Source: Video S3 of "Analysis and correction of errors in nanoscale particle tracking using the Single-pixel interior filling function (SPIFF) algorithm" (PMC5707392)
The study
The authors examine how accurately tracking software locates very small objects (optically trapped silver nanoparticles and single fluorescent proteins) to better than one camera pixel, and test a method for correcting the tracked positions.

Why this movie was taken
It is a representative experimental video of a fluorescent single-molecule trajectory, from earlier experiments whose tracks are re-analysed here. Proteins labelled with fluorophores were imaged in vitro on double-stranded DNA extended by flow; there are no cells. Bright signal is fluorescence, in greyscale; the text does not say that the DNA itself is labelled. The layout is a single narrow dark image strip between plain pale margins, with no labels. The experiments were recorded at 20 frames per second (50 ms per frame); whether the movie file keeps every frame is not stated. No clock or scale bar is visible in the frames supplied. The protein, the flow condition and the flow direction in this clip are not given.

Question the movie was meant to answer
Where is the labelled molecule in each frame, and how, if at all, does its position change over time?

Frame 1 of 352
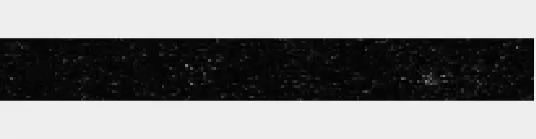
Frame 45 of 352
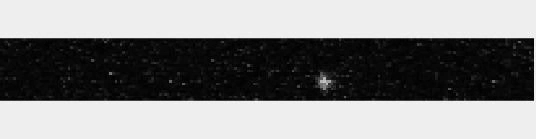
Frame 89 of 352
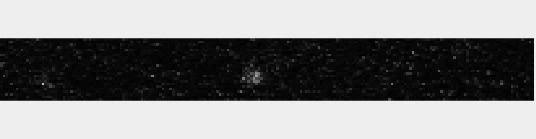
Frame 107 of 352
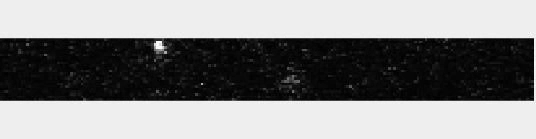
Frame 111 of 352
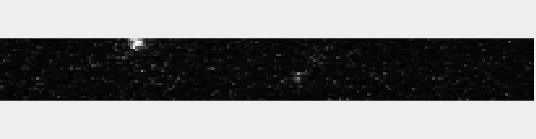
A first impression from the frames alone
Sideways wobble seems to grow toward the outer end, which may reveal the tethered end and the flow direction. Seen: in the sampled frames, molecules in the starting-end third keep nearly the same sideways position (frames 1-45, 244, 301-311). The middle molecule strays more (frame 201). The outermost protein strays most (frames 201, 242), and its average track is shifted slightly to one side, so the path looks tilted or curved near that end. At frame 242 the outermost protein is displaced most, the middle molecule less, and the one nearest the starting end hardly at all. Established: on singly tethered, flow-stretched DNA, tension falls and transverse fluctuation rises toward the free end. Inference: the DNA may be tethered near the starting end with flow running outward, which the background does not state. That is also the direction of the first molecule's net travel. Frame 201 fits less well, because the middle and outermost molecules are displaced about equally.

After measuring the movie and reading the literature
DNA wobble seems to grow along one strand
One glowing protein on one stretched DNA strand wobbled more from side to side as it travelled, as expected if the far end of the DNA is loose, but side-by-side comparison with a second protein gave mixed support.

The claim needs the outermost protein to wobble more than the middle one at the same moment. That test is mixed. In frames with both molecules well seen, the outermost strays more in 58 of 111. It does so clearly in frames 242-272 (20 of 28), not in 273-318 (21 of 42) or 194-207 (7 of 13), and the order reverses in 211-240 (9 of 28), when the outermost protein stands almost still. The third molecule, meant as a near-end example, is too dim to count. So 'the outermost strays most' holds only part of the time.

The stronger support comes from one molecule of three. The first protein travels from right to left, and its sideways scatter rises from 0.7 display pixels near the start to about 2 in the middle and about 4 in the outer third. Planted artificial spots give a fitting error of only 0.5-0.8 pixels, and brightness matching keeps the outer third about twice as variable. The rise is uneven: within sub-ranges of the path it is not significant, and near versus middle is marginal (p 0.06). Time and position go together in this molecule, but a second protein later at the same mid-strand place shows the same scatter (2.6 against 2.3 pixels, p 0.73), which speaks against slow drift.

The first reader's frame 242 is real, at about 8, 5 and 2 pixels from outer to inner; frame 201 gives about 10 and 5. Both are chosen frames.

A strand held on the right and loose on the left fits the first passage better than no gradient, both ends held, or a loose right end. Neighbouring proteins also shift sideways together after frame 242. I put this at about 70%. The cause, falling tension, is not tested here. Nor is surface contact, my guess for the 30 still frames at the far left, which also shift the path sideways there. Leftward flow is weaker still: one of three molecules drifts left significantly, and free blobs hint at it only faintly.

The source paper analyses motion along the DNA only; I found no sideways motion or tether side in the text passages, Figure 5, supplement sections 6-7 or Figures S12-S15. The effect is known: PMC4725763 showed fluctuations growing with distance from the tether at five sites and used the sideways spread to place bound proteins. What remains is a partial confirmation on one strand, with no other movie in which to repeat it.

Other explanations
1. Both ends held, at least part of the time: about 10%. For: the far-left spot is still in 30 frames (211-240) and no more mobile than the middle in 273-318 (21 of 42). Against: fits A's first passage worse than flat; wobble at the far left returns in 242-272 (20 of 28).

2. No stable gradient; chance or change over time (position and time are confounded in A): about 8%. For: half the same-frame comparisons overall; no significant trend inside sub-ranges. Against: at the same mid-strand place A earlier and B later agree (SD 2.30, n 74 vs 2.62, n 141; p 0.73), and scatter there does not change with time (B p 0.29, A p 0.40).

3. Contamination by free proteins crossing the strip: about 6%. For: 266 off-path blobs, so some outlying fits may be stolen; planted spots were put in quieter places, so this error is not in the 0.5-0.8 px. Against: without residuals above 7 px the trend stays (rho -0.20, p 0.005).

4. Fitting error from dimming: about 4%. For: A dims leftward (fitted volume about 1500 vs 2300-2850). Against: planted-spot error 0.8 px at most for A's brightness; brightness match.

5. Free end on the right: about 2%. Fits far worse than flat.

Flow direction is separate: off-path steps left 54 vs right 32 (p 0.02, pairs not independent), and image correlations are nearly symmetric.

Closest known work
PMC4725763 (opened), nearest: lambda DNA tethered at one end and flow-stretched, quantum dots at five sites. 'The magnitude of both longitudinal and transverse DNA fluctuations increased with increasing distance from the tether point'; transverse SD was then used to estimate where bound proteins sit; surface-stuck proteins had much lower SD; net movement was biased to the free end. Same: the gradient and its use as a position gauge. Different: known tether and fixed labels there; a moving protein with unrecorded tether here. Left as new: only reading the tether side from a travelling protein, in one molecule.
PMC12377632 (opened, passages): tethered lambda DNA in shear flow, fluctuations of the free end along the DNA; same physics, no gradient along the strand in the passages read.
PMC8615959 (opened, passages): review; single-end tethering by flow is a standard layout.
Lin et al. 2009 and Blainey et al. 2006 were not available.

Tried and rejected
Duplicate frames: none. Same-frame outer vs middle: 58 of 111, mixed; middle vs inner: 24 of 42, not shown. Gradient inside sub-ranges of A's path: none significant. Drift over time at mid-strand: none found. Molecule C as near-end example: too dim. Middle molecule quieter while A is still: MAD 1.67 vs 2.19 but SD 3.50 vs 2.32, Levene p 0.47, no effect. Shared along-DNA motion: no x correlation. Flow direction from free blobs: weak leftward excess only. 'Both ends held' and 'free right' laws: worse than flat.

